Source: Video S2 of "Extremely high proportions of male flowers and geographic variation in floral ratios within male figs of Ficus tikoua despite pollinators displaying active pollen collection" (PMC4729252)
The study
The authors survey the number and position of male flowers in male figs from wild populations in southwest China, and examine how the pollinator, an undescribed Ceratosolen species, handles pollen. Fig wasps can pollinate passively (pollen dusted on the body) or actively (pollen loaded into and taken from thoracic pockets with the forelegs).

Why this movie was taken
To record directly how female wasps behave after entering a fig. Branches with receptive female figs were cut in Mianyang (Sichuan Basin) in June 2015. Naturally emerged female wasps were introduced; more than 10 min later the fig was cut in half and viewed under a stereoscope (Leica EZ4D). Single colour view, natural colours, no marker or treatment. The dark insects are the wasps; the fig cavity is lined with female flowers. Wasps enter figs through the ostiole. No clock or scale bar; frame interval not stated; many frames are repeats.

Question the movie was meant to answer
What do the female wasps do with their bodies and legs on the flowers inside a receptive female fig?

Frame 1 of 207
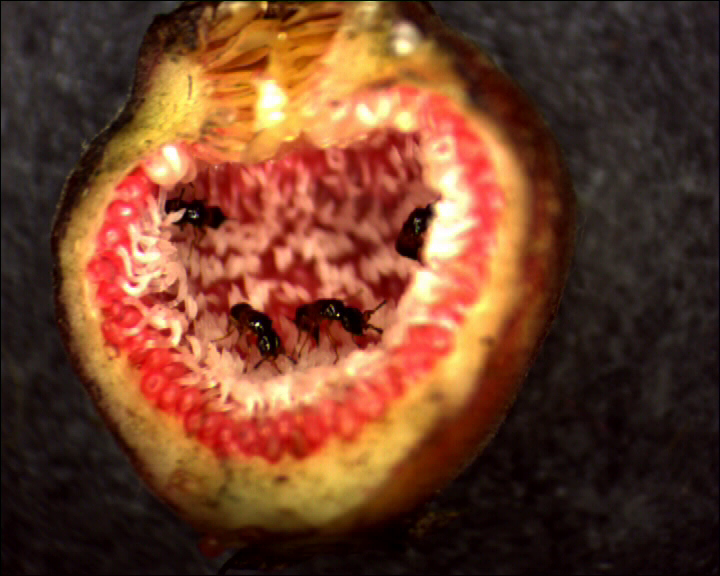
A receptive female fig is hosting four female *Ceratosolen* wasps on its flowers. The fig is an enclosed inflorescence: overlapping bracts close the ostiole, its only entrance, and the cut exposes flowers with red bases around the ovaries and pale stigmas forming a nearly continuous platform facing the cavity. Foundresses squeeze through such bracts, usually losing their wings, and no wings are evident here.

In dioecious figs, female trees make seeds, while male trees produce pollen and rear wasp larvae in galled ovaries. In other species, long styles in female figs generally keep the ovipositor from reaching the ovule, so a wasp that enters can pollinate but leaves no offspring. She still typically probes the styles. An active pollinator would also repeatedly bring her forelegs to pockets beneath the thorax and then to the stigmas; a passive one would simply shed pollen while moving. The movie tests which leg and body movements occur.

At this moment the wasps are already on the stigmatic surface. Two stand on the cavity floor with legs spread among the stigmas, and one of them bends her gaster down toward the flowers, a posture consistent with oviposition probing. One still frame cannot show ovipositor insertion or foreleg pollen transfer, and no pollen is resolved.

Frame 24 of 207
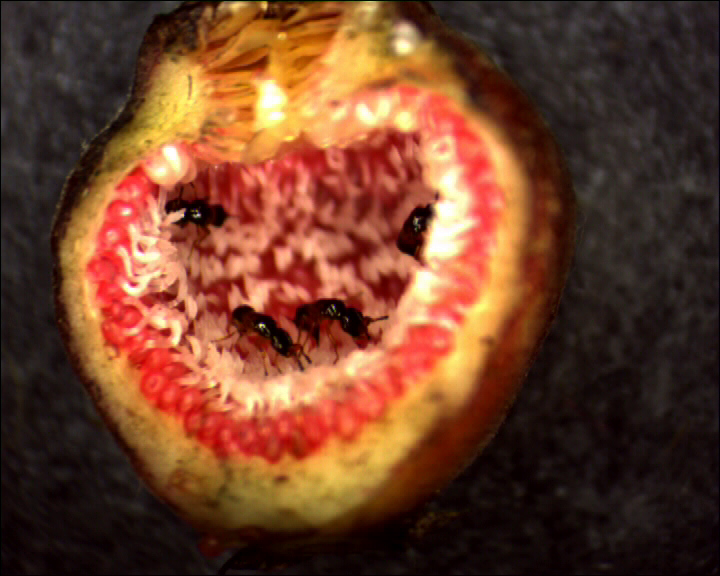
The two wasps on the cavity floor are working the stigmas from a fixed spot rather than walking across them. The first keeps her gaster almost in place while her head and thorax swing, dipping straight down toward the flowers and then turning toward her neighbour, with her antennae and front legs reaching over the stigmas ahead. A hind end that stays put while the front sweeps is what an ovipositor lodged in a style would produce, though a firm grip by the hind legs would look the same.

The second keeps her gaster arched down at the same flowers throughout, which strengthens the probing reading from the first frame. Meanwhile her head appendages fold in close to her face, then extend again. This could be antennal tapping, grooming or foreleg work; the antennae and forelegs overlap too much to tell, and no clear reach to the thoracic pockets is seen. Active pollination therefore remains untested here. The two wasps on the side walls hardly shift.

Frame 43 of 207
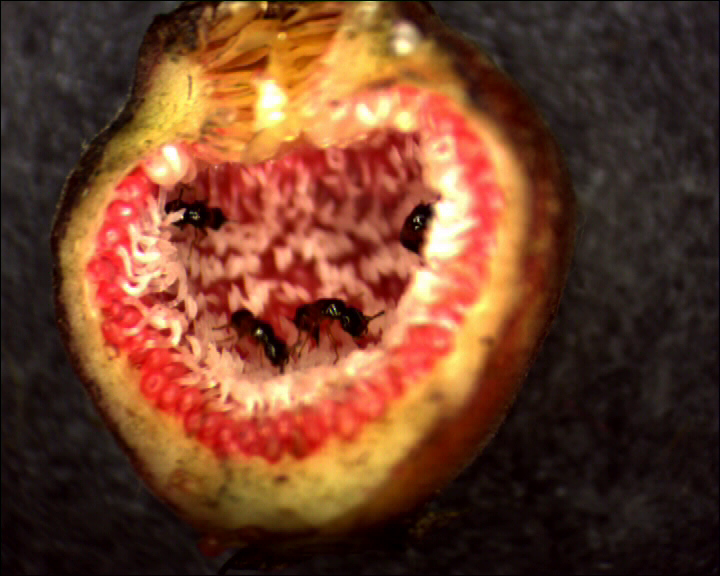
The first floor wasp keeps working one small patch of stigmas, moving her front end while her gaster stays at nearly the same flowers. She begins with her head turned toward her neighbour and her front appendages stretched over the stigmas. She then draws them in and swings her head and thorax back down, ending in a steep dip with her face close to the stigmas. This repeats the earlier dip, so it looks like a recurring movement around a fixed hind end, as expected if she probes with her ovipositor while examining nearby stigmas. Part of her thoracic underside is in view: two slender, pale legs stand on the stigmas just behind her head for most of the interval. Legs used as props are not handling pollen, so these pauses are for inspection and support, with any pollen transfer still to be shown.

The second wasp holds her gaster arched down at the same place, with an appendage still extended from her head. That persistence favours prolonged style probing, although the ovipositor itself is not resolved. The wall wasps only shift slightly, and none of the four leaves its patch.

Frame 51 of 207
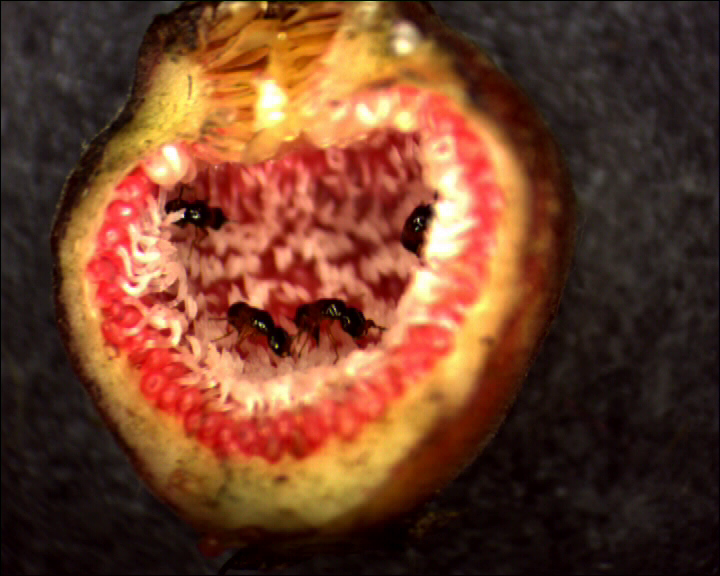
The first floor wasp takes her weight off the legs that had propped up her front end. From the steep, face-down posture she raises her head and thorax, reaches a front appendage toward her neighbour's hind legs, then draws it in. As she does so, the slender pale legs behind her head leave the stigmas and fold back beneath her thorax, where two of them lie together at the end. Their place at the front of the thorax suggests forelegs. Lifting them frees them for other work, such as grooming or reaching the pollen pockets on the thoracic underside, but neither contact is resolved. Her gaster tilts slightly and stays over the same flowers, so her hind end must now carry more of the grip, by legs, a lodged ovipositor or both.

The second wasp keeps her gaster arched and lowers her raised head appendage, probably an antenna, toward the stigmas ahead, as if sampling them. A dark pointed structure beneath her stays directed at the flowers; it could be the gaster tip or ovipositor, or an overlapping leg. The wall wasps stay put.

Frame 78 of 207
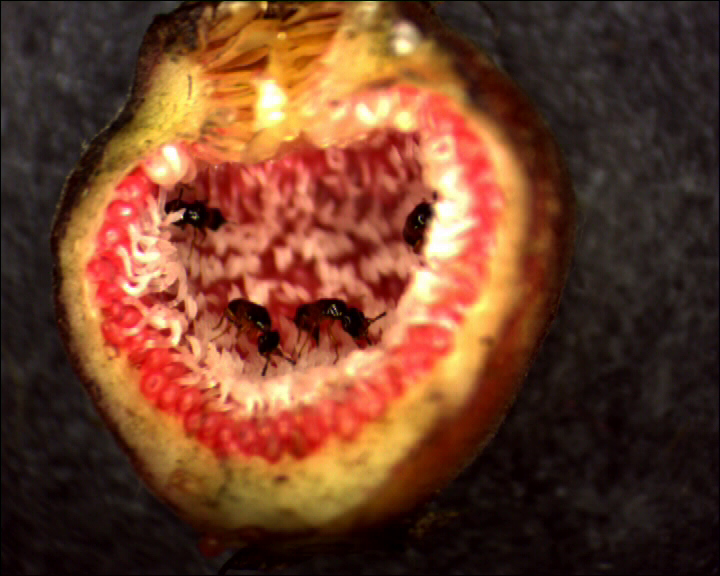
The first floor wasp changes from scanning stigmas to working her legs beneath her body. Early in the interval she turns her head down toward the cut edge by bending at the neck, while her thorax and gaster stay in place; her two dark antennae spread over the stigmas from the front of her head. With the head then almost still, the slender pale legs under her thorax swing several times between a position close behind her head and one folded back beneath the mid-thorax, near where pollen pockets lie in active pollinators.

Such to-and-fro strokes are what an active pollinator would make when taking pollen from the pockets to the stigmas. Grooming, or shifting a grip, could look similar: no pollen, pocket contact or stigma contact is resolved, and identifying these as forelegs is probable rather than certain. The legs are not walking her anywhere, because her gaster remains over the same flowers.

The second wasp keeps her gaster arched and raises her head appendage again, so its earlier lowering was part of continued antennal movement. The dark point beneath her has not moved, which fits sustained probing, though a leg is not excluded. The wall wasps stay in place.

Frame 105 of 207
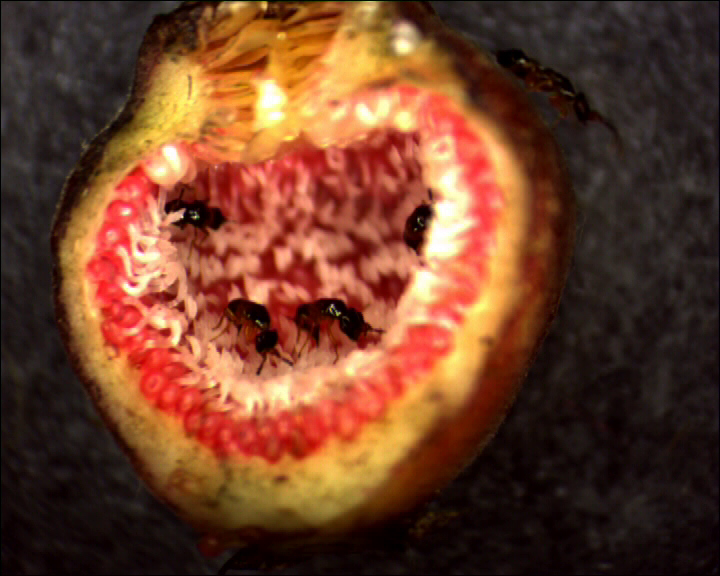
The first floor wasp keeps stroking with the slender legs beneath her thorax while the rest of her body is nearly still. They reach forward behind her head, fold back under the thorax so that the flowers show through the gap, and come forward again. Her head stays down and her antennae shift only slightly, so the movement belongs to the legs and is not a side effect of turning. Repetition at one patch makes a purposeful task such as pollen transfer or leg cleaning more likely than a change of footing, but the ends of the strokes are too small to resolve.

The second wasp repeatedly lowers and raises her head appendages, ending with them down on the stigmas ahead, while her gaster stays arched over the same flowers. That rhythm fits antennal sampling alongside prolonged style probing. The wall wasps stay put.

A fifth insect comes into view beside the ostiole end early in the interval and walks down the outer flank, long thin antennae leading. Its slim, narrow-waisted body is clearly longer than the foundresses appear; an ant or a slender wasp is possible. It makes no visible contact with the foundresses, and they show no obvious response.

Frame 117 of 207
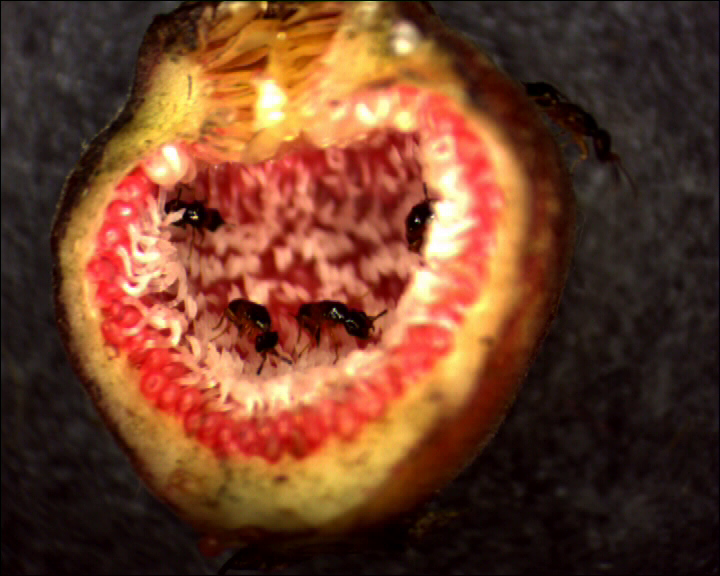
The two floor wasps now divide into different tasks: the first strokes with her legs, while the second samples with her antennae. The first holds her head down as the pale legs beneath her thorax swing back and then partly forward again, continuing a movement expected of pocket-to-stigma pollen handling, though grooming remains possible. The second keeps her head appendages low and level over the flowers, then lifts and spreads them by the end. The raised one has a brown base and a dark outer part jointed to the front of the head, as an antenna would, so inspection is the better reading for her. Her back flattens, yet her hind end and the dark point beneath it stay at the same flowers, which strengthens the case that something there is lodged or gripped.

The wall wasp nearest the outside visitor tilts slightly and extends slender appendages from her head end, probably antennae. She too works in place.

Outside, the visitor advances, then slows, with a pale leg reaching toward the fig. A thin edge stands clear of its back over the gaster, as folded wings would, and the gaster ends in a short spike. That favours a winged female wasp over a worker ant. With the fig wall between them, the movements inside need not be responses to it.

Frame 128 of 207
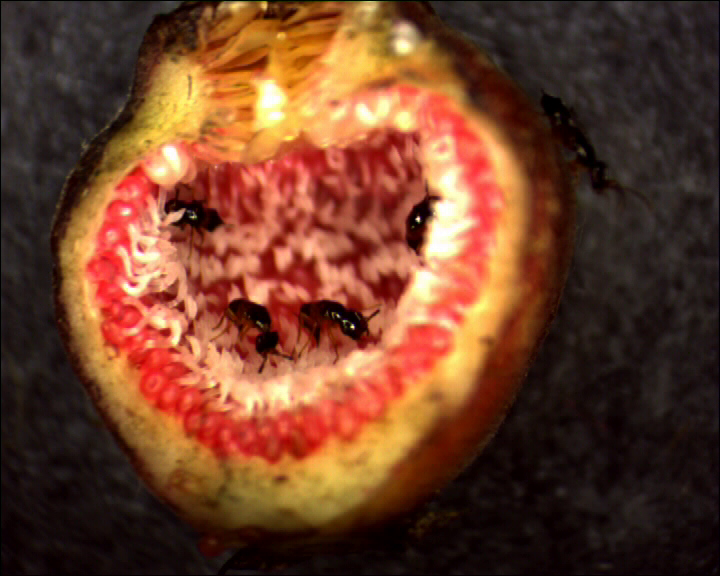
The first floor wasp continues her leg strokes, so this is a sustained bout rather than a brief adjustment. The pale legs beneath her thorax come forward behind her head, separate, and end folded back with open flower surface between them and her head. Her head, antennae and gaster barely shift. Handling pollen from thoracic pockets would produce this, as would cleaning the legs.

The second wasp's gaster stays over the same patch while her dark antenna is held up over the stigmas. Beyond it a finer, paler brown appendage stretches out from behind her head. Its colour matches the legs rather than the antenna, so it is probably a far-side leg, reaching over stigmas or bracing her. The wall wasp nearest the visitor rocks slightly and ends with one slender appendage raised and another bent across the stigmas, consistent with local sampling.

Outside, the visitor edges down the fig and then nearly stops, swinging its head and antennae outward, down and outward again, as if sampling odours or surfaces before choosing a path. The slender spike at the end of its gaster is clear, and fits a short ovipositor; a winged fig wasp, whether a pollinator still outside or a non-pollinating species, is a better guess than an ant.

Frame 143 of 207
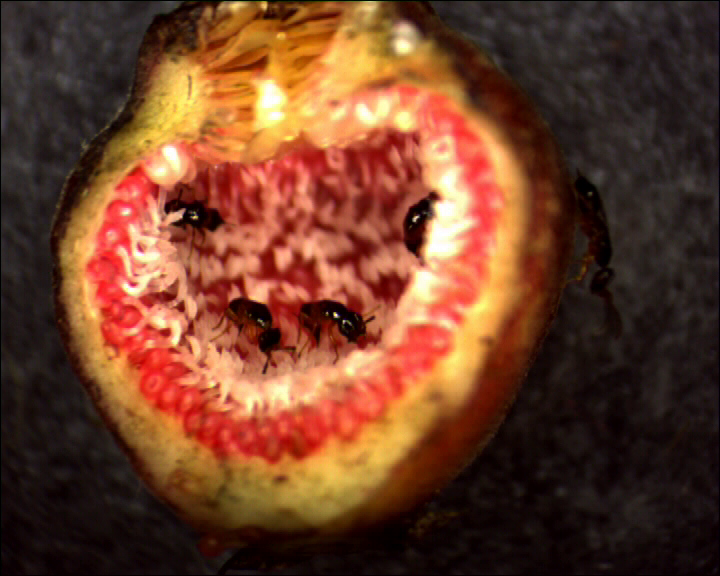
The second floor wasp tips her front end back down to the stigmas, while the first goes on stroking with her legs. The second wasp's head sinks and rounds downward, leaving one dark antenna projecting with the paler appendage close beside it, and her gaster stays over the same flowers. This continues the alternation of lifting and dipping around a fixed hind end, as expected of style probing combined with close inspection of neighbouring stigmas. Her own forelegs are mostly hidden, so the dip could also bring them to the stigmas.

The first wasp's pale legs reach forward beneath her thorax, fold back, and reach forward again, with her head almost unmoved. The cycle fits repeated pollen transfer but also grooming, since neither pocket nor pollen can be seen. The wall wasp nearest the visitor draws in her raised appendage and tilts her body slightly without leaving her patch.

Outside, the visitor resumes walking down the flank, its head and antennae swinging out and then back down while pale legs reach for the fig surface. Its earlier near-stop was therefore only a pause. A thin edge again stands off its back, consistent with folded wings.

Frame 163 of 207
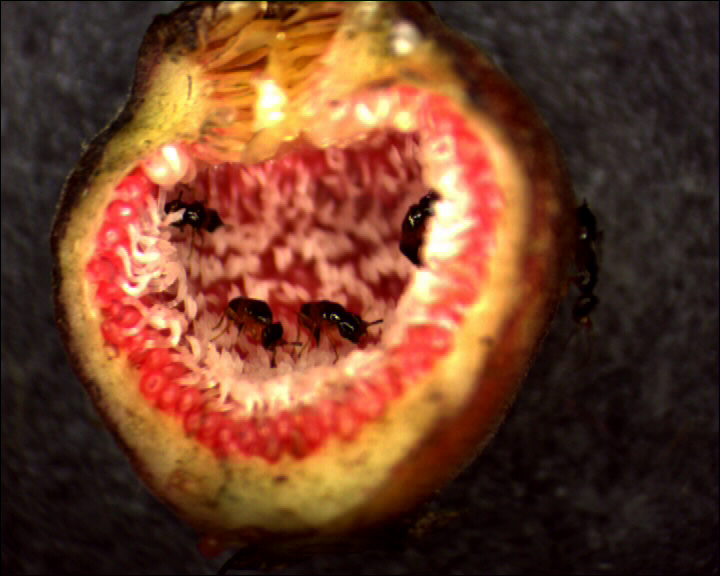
The wall wasp nearest the visitor now gives the clearest posture change inside the fig: she turns slightly on her patch, and the broad, probably abdominal, end of her body lengthens and tapers against the stigmas. This fits a female bending her gaster tip to a flower to start or adjust style probing, though a change in viewing angle could also expose the tip, and no ovipositor is resolved.

The first floor wasp's legs fold back beneath her thorax, leaving the flowers behind her head uncovered, and then come forward again close to the head. Her antennae stay spread, so she strokes and samples at once; pollen handling and grooming both remain possible. The second lowers her antenna from raised to level over the stigmas, then lifts it part of the way again. Both keep their gasters over the same flowers.

Outside, the visitor walks further down, then almost pauses against the fig, with its narrow waist and distinct head in profile and the spike still at its gaster tip. These features fit a slender wasp, and the foundresses again show no clear response.

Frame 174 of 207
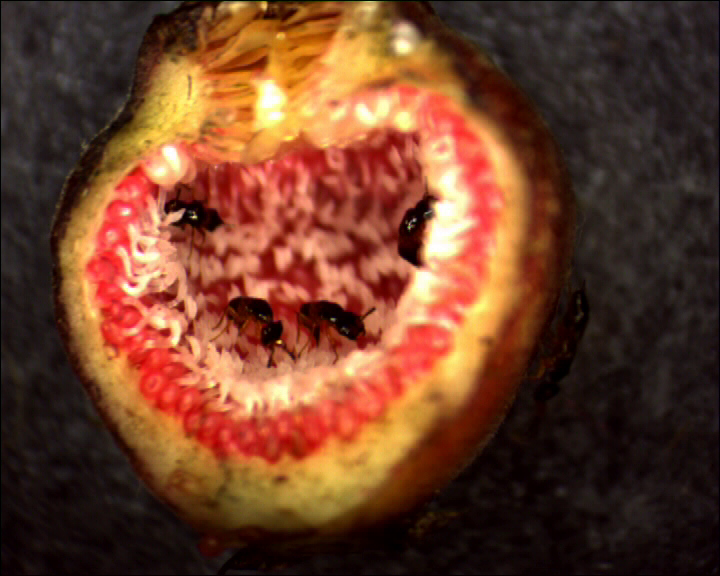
The first floor wasp keeps her leg strokes going while adjusting one antenna. The pale legs beneath her thorax fold back, reach forward to her head, and end separated, with one in each position. That separation suggests that they can move alternately rather than only as a pair, as legs gathering and delivering pollen, or cleaning each other, might do. One antenna swings from level toward the stigmas below her face, narrowing the angle with the other without the tips meeting. A bright point at her face appears only at the end; it could be a glint, so it is not evidence of pollen.

The second wasp tilts her antenna from near level to steeply raised as her head rounds downward, another turn of her lift-and-dip cycle, with her hind end unmoved. The wall wasp nearest the visitor holds her hind end at the same stigmas, then shifts her front end and raises a slender appendage, probably an antenna. Persistent gaster positions favour probing, though no inserted ovipositor is resolved.

Outside, the visitor walks on down the curving flank, antennae and pale legs reaching toward the surface, and now gains ground quickly after its slow passage.

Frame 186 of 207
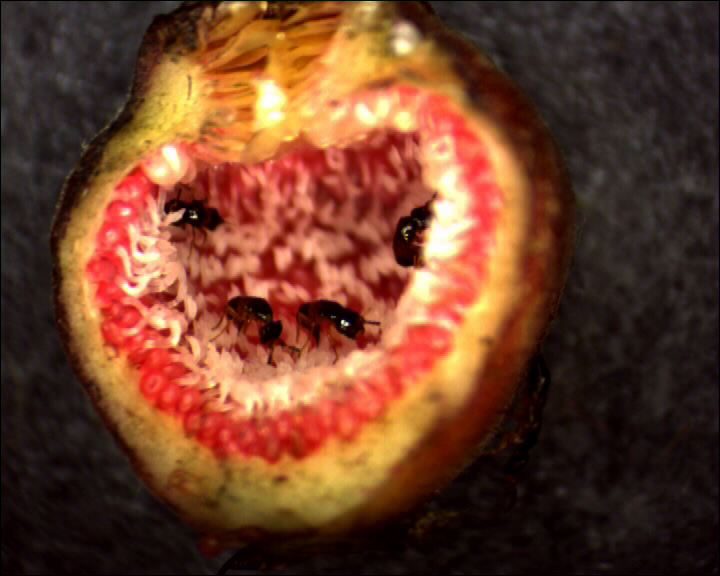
The wall wasp nearest the visitor appears to pivot on her patch and change how her gaster meets the flowers. The tapered end seen against the stigmas gives way to a broad, blunt one, while a notch opens between her body sections and fine pale appendages, probably legs, show along her underside. She may have ended or readjusted a probe, or simply rolled enough to hide the tip, so her earlier taper is weak evidence for sustained probing.

The first floor wasp stays head-down and lifts one antenna toward her neighbour's legs; the bright point at her face is gone, which fits a glint. Beneath her thorax the pale legs go back, forward and back again. Their rhythm outlasts the changes in her antennae, so the two are controlled separately: antennae for sampling, legs for pollen handling or grooming. The second wasp holds her antenna raised, then lowers it slightly below level late in the interval as her head lifts, with her gaster over the same flowers.

Outside, the visitor continues toward the fig's base, partly passing behind its curve.

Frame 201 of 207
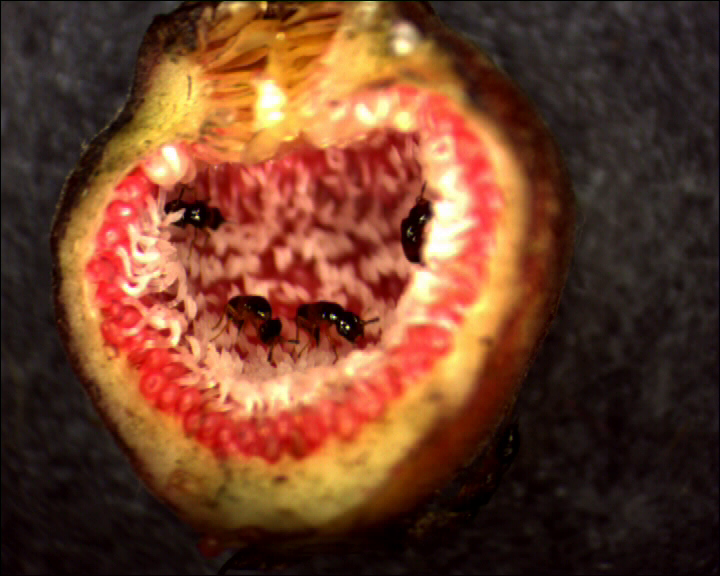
The foundresses keep working the same stigmas, and the wall wasp nearest the visitor shows that her movement is a rocking cycle. She tucks her head in against the stigmas, extends it again with a slender appendage, probably an antenna, raised ahead, and then draws her body close and nearly parallel to the wall. Her hind end goes from broad to narrow again while staying near the same flowers, so a blunt end need not mean that she ended a probe. Rocking around a lodged ovipositor would look like this, but so would gripping and rolling.

The first floor wasp's legs move forward, back and forward again beneath her thorax, while her head stays down and her antennae shift a little. The second lifts her antenna steeply, then lowers it, with her gaster still in place; a pale leg shows briefly under her thorax, but one appearance is not a stroke cycle. Persistent hind ends fit attempted oviposition, and the first wasp's repeated leg movement fits active pollination beside it, although pollen and pocket contact remain unseen.

Outside, the visitor continues toward the fig's base.

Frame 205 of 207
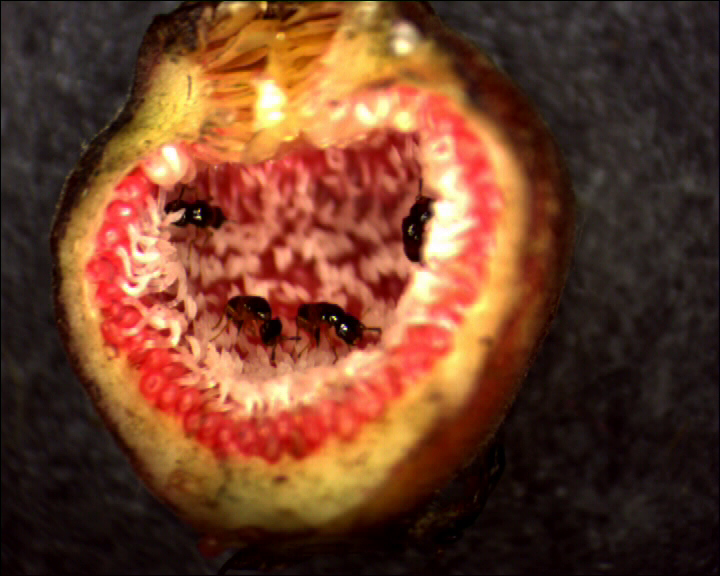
The foundresses end as they began, working stigmas within reach while their hind ends stay over the same flowers. The second floor wasp lowers her antenna from slightly raised to level, bringing it over the stigmas again. Her gaster barely moves, and the dark point beneath it still meets the same flowers. The first keeps her face down, her two antennae spread, and the slender pale legs beneath her thorax in view, one of them slanting toward her head. The wall wasp nearest the visitor only tilts slightly, a small part of her rocking.

Staying on one patch fits prolonged style probing, but no inserted ovipositor is resolved. The first wasp's leg strokes make active pollination plausible, yet this short interval adds no complete stroke and shows no pollen, so leg grooming is still not excluded.

Outside, the visitor moves further round toward the fig's base, without visible contact with the foundresses.

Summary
A receptive female fig offers its pollinators a cavity lined with flowers whose pale stigmas form a nearly continuous platform. In other dioecious figs, styles in female figs are longer than the pollinator's ovipositor [PMC9375967], so foundresses probe and may pollinate without leaving offspring. Here four apparently wingless *Ceratosolen* females are already on the stigmas at frame 1, and each stays on her patch to frame 205. The first floor wasp swings and dips her front end around a nearly fixed gaster (frames 1-43), with slender pale legs standing on the stigmas. At frames 47-51 she lifts them, turns her head toward the cut edge by frame 55, and from then on swings them repeatedly forward and back beneath her thorax while head and gaster stay almost still. The second keeps her gaster, and a dark point beneath it, over the same flowers throughout while her antennae lift, spread and dip. One wall wasp rocks in place, most clearly from about frame 143; the other barely shifts, with a fine filament trailing from her gaster tip that may be an exposed ovipositor or its sheath. A long, slender insect, probably a winged wasp, walks down the outside from frame 82, with no clear response inside.

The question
The movie answers this partly. The females hold their hind ends over chosen flowers while their antennae sample nearby stigmas and, in the first wasp, the legs behind the head stroke to and fro beneath the thorax. The strokes recur from about frame 63 to frame 197: compare frames 90, 128, 155 and 194 (legs folded back) with 93, 136, 159 and 197 (legs forward). This is the movement expected if forelegs carry pollen from thoracic pockets to stigmas, and earlier work describes *F. tikoua* as actively pollinated [PMC4256256]. The movie alone falls short of proof: the legs are probably forelegs, but pocket contact, stigma contact and pollen are not resolved, and grooming could look similar. Attempted oviposition is likely from the fixed hind ends, but no inserted ovipositor or egg is seen. Only about one frame in four is a new image, and the real interval is unknown, so stroke rate cannot be read.

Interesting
1. The first wasp's leg strokes begin when her wide head swings stop, while her neighbour mainly samples with her antennae. Wasps may scan first and then handle pollen at a chosen spot. The change is clear in this one wasp; its purpose is a guess. Film more foundresses from below at high speed, with pollen-free wasps as controls, and count grains on stigmas before and after a bout.

2. The wasps keep working after the fig is cut open. Contact cues from stigmas, or a lodged ovipositor, may hold them despite light and drying air. The persistence is clear; its cause is a guess. Compare patch residence in cut figs under dim red and bright light, and on washed stigmas, and freeze wasps in place to look for inserted ovipositors.

3. Two foundresses work side by side without visible fighting, although the first repeatedly reaches an antenna toward her neighbour's legs. This could reflect tolerance, or simply bodies anchored by probing. Confidence is moderate for this pair only, since the wasps were introduced. Vary foundress number and score contacts, spacing and seed set.

4. Crowded stigmas form a platform, so pollen left at one patch might fertilise several flowers, as in figs where pollen tubes cross between stigmas. The platform is fairly clear; sharing is speculative. Place pollen on one stigma and trace the tubes with aniline blue, or count seeds around it.

